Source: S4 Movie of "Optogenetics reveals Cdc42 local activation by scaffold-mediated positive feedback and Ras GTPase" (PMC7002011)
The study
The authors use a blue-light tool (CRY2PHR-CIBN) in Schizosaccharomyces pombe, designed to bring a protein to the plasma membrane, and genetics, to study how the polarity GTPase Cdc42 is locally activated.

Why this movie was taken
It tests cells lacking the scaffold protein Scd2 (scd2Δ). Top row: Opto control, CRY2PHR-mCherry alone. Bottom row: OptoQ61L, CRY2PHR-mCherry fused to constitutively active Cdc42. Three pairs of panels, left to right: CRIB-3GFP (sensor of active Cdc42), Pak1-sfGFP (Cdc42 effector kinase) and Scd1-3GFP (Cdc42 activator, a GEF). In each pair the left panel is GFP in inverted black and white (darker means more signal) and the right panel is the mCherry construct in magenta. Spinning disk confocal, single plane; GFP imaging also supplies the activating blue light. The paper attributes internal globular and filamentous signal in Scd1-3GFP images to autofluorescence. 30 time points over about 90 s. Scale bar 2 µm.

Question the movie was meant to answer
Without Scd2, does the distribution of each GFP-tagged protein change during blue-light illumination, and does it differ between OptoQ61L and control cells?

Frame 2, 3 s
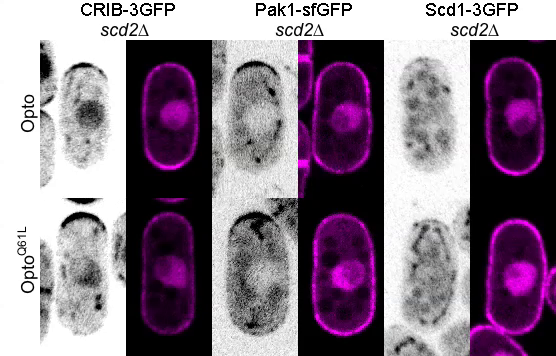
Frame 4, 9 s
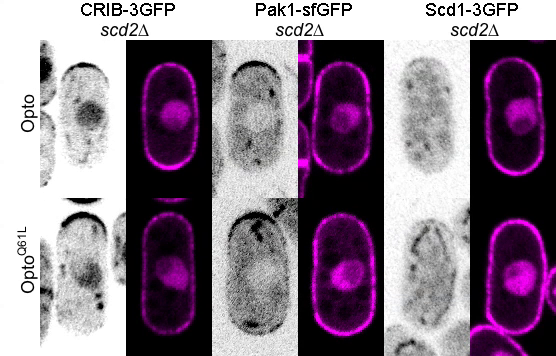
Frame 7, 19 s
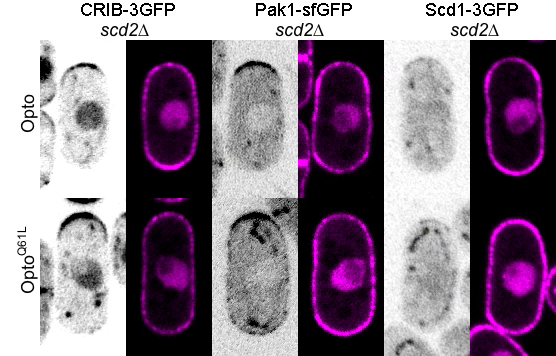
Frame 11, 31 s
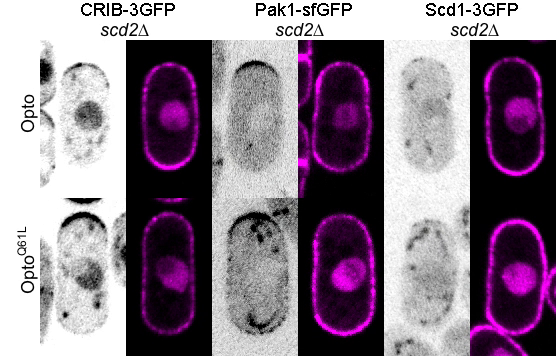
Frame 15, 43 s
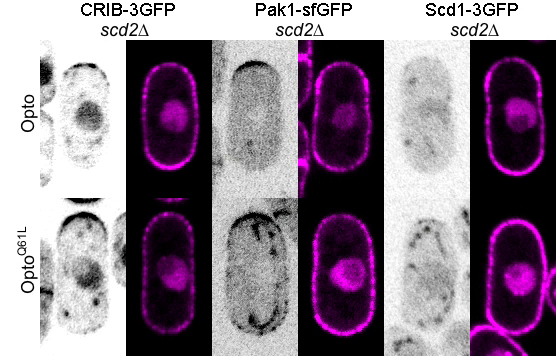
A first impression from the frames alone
The light-recruited construct is less abundant on the pole that carries the active Cdc42 zone. Seen: once recruited, the construct is dimmer at the Pak1-capped pole of the OptoQ61L cell than along its sides. In the control CRIB cell the far, uncapped pole is brighter than the capped one. The bias is present from the first recruited frames, so it was probably set by the pre-existing anchor distribution. Known: polarized secretion at growing poles adds fresh membrane and can push slowly exchanging membrane proteins away. Inference: secretion-driven flow could deplete the anchor there, so the tool would load Cdc42 preferentially onto non-growing membrane. Crowding at the pole or pole curvature in the optical section are alternatives.

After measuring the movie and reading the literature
Light-recruited protein thins out at growing tips
After blue light pins a fluorescent protein to the yeast cell membrane, it gradually fades at the growing end relative to the sides in 13 of 14 filmed cells, which fits a sweeping-away effect that the same laboratory later described as membrane flow from secretion.

No available movie blocks secretion, marks total membrane or follows the anchor, so the mechanism below is inferred, not shown.

The first reader saw less light-recruited CRY2PHR-mCherry at the pole carrying the active Cdc42 zone. I traced the cortex in all 14 cells of S4 (scd2Δ) and S3 (scd2+), with and without cytosol subtraction.

As a static deficit, the claim is only partly right. In raw signal the capped pole ends below 0.9 of the sides in 8 of 14 cells, 3 of 6 in this movie. The named OptoQ61L Pak1 cell is sound (0.75 to 0.49 of the sides). The named control CRIB cell has a bright far pole but its capped pole merely equals the sides. The OptoQ61L CRIB and Scd1 cells show no deficit. Poles vary widely for other reasons: one opposite pole in S3 is itself at 0.57.

What is consistent is a change over time that the reader did not see. Relative to the sides, the cap-side pole falls within 90 s in 13 of 14 cells, while the opposite pole falls in 7. The cap-side pole loses more than the opposite in 14 of 14; the cytosol-subtracted measure gave 11 of 14 and was not significant within S3. Local loss follows the initial GFP cap only weakly, beating rotated caps in 10 of 14 cells. All 7 Opto controls show the fall, so active Cdc42 on the construct is not needed. The exception, the OptoQ61L Scd1 cell, has a weak cap, saturation and a touching neighbour.

The bias was therefore not simply set before light, as the reader proposed, although some cells are already biased at 3 s, so an early anchor or optical contribution stays open.

Membrane flow remains the best explanation. The group's review, using this very tool, says that the anchor is homogeneous in the dark, that light-driven oligomers stay longer on the membrane, and that they are then displaced from the growing pole over 240 s. The primary paper was unavailable. A later paper extends the idea to ritC-anchored Cdc42.

The source paper does not report it. Construct recruitment is plotted for sides only, clustering is left uncharacterised, and the reviewer exchange does not raise it in the passages found. Its RFP images show it uncommented in some cells.

What remains is a small addition: the same fall in 2 of 3 scd2Δ and 4 of 4 scd2+ OptoQ61L cells. Any effect on effector distribution was not tested. The finding should rank low.

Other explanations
1. Anchor (CIBN-RitC) already low at the growing pole: about 10% as main cause, plausible contributor to the early bias. For: bias at 3 s in some cells. Against: T/S falls further in 13/14; the review says CIBN is homogeneous in the dark; Fig 2B anchor image looks roughly even in one cell. Not measured in these cells.
2. Optics, tilt, pole curvature or focus drift: about 5% for the progressive loss, but likely a large part of the static scatter (raw B/S 0.57-1.92). Against: the cap-side pole loses more than the opposite in 14/14, with the rim re-found in each epoch. No focus or membrane marker to exclude it.
3. Crowding or competition by the cap: about 3%. Against: occurs in 7/7 Opto cells, and deepens while GFP caps fade in S3. No direct test.
4. Photobleaching: about 1%. Against: sides change little and the opposite pole gains or holds in 11/14; it falls in 3 S3 Opto cells.
5. Dilution by tip growth: not separable from membrane addition here; about 1% as a distinct cause.

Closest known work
Nearest opened: PMC10078680 (FEBS J 2021, Gerganova & Martin; passages read): same organism, CRY2-CIBN-RitC tool, light-induced loss from the growing pole and flow explanation. Not treated in passages read: scd2Δ, Cdc42Q61L cargo. Its primary source PMC8448446 (Sci Adv 2021, shares authors with the source) is not in the open collection and was not read, so it may cover more. PMC11437197 (Nat Commun 2024; passages read): slow ritC multimers and light-bound optoGAP deplete from secretion zones; differs in using constitutive ritC-Cdc42. PMC7565336 (Cells 2020; passages read): CRY2-Cdc42 clusters at sides with tip loss of Scd2/Scd1; no construct loss from tips in returned passages. Left as new: only that the same loss is seen in scd2Δ cells and with Cdc42Q61L as cargo.

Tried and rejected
Threshold contour merged with neighbours and was discarded for a capsule-guided rim, checked by overlay. A check's summary crashed and was redone in a check. Cytosol subtraction gave near-zero or negative values in some S3 poles; rechecked raw with rim re-found per epoch, which lowered 14/14 to 13/14 for T/S falling and changed T-falls-more-than-B from 11/14 to 14/14. Pole width: in the raw-rim-minus-cytosol data the late deficit against the sides fades with wider windows in some cells (S3 Opto CRIB -0.12 to 0.81; S4 Opto Scd1 0.41 to 0.93; S4 Opto Pak1 0.73 to 1.06), so it is confined near the pole there. Static steady-state correlation of construct with GFP was mixed (r -0.66 to +0.24). Static pole-to-pole ratio alone rejected as evidence.

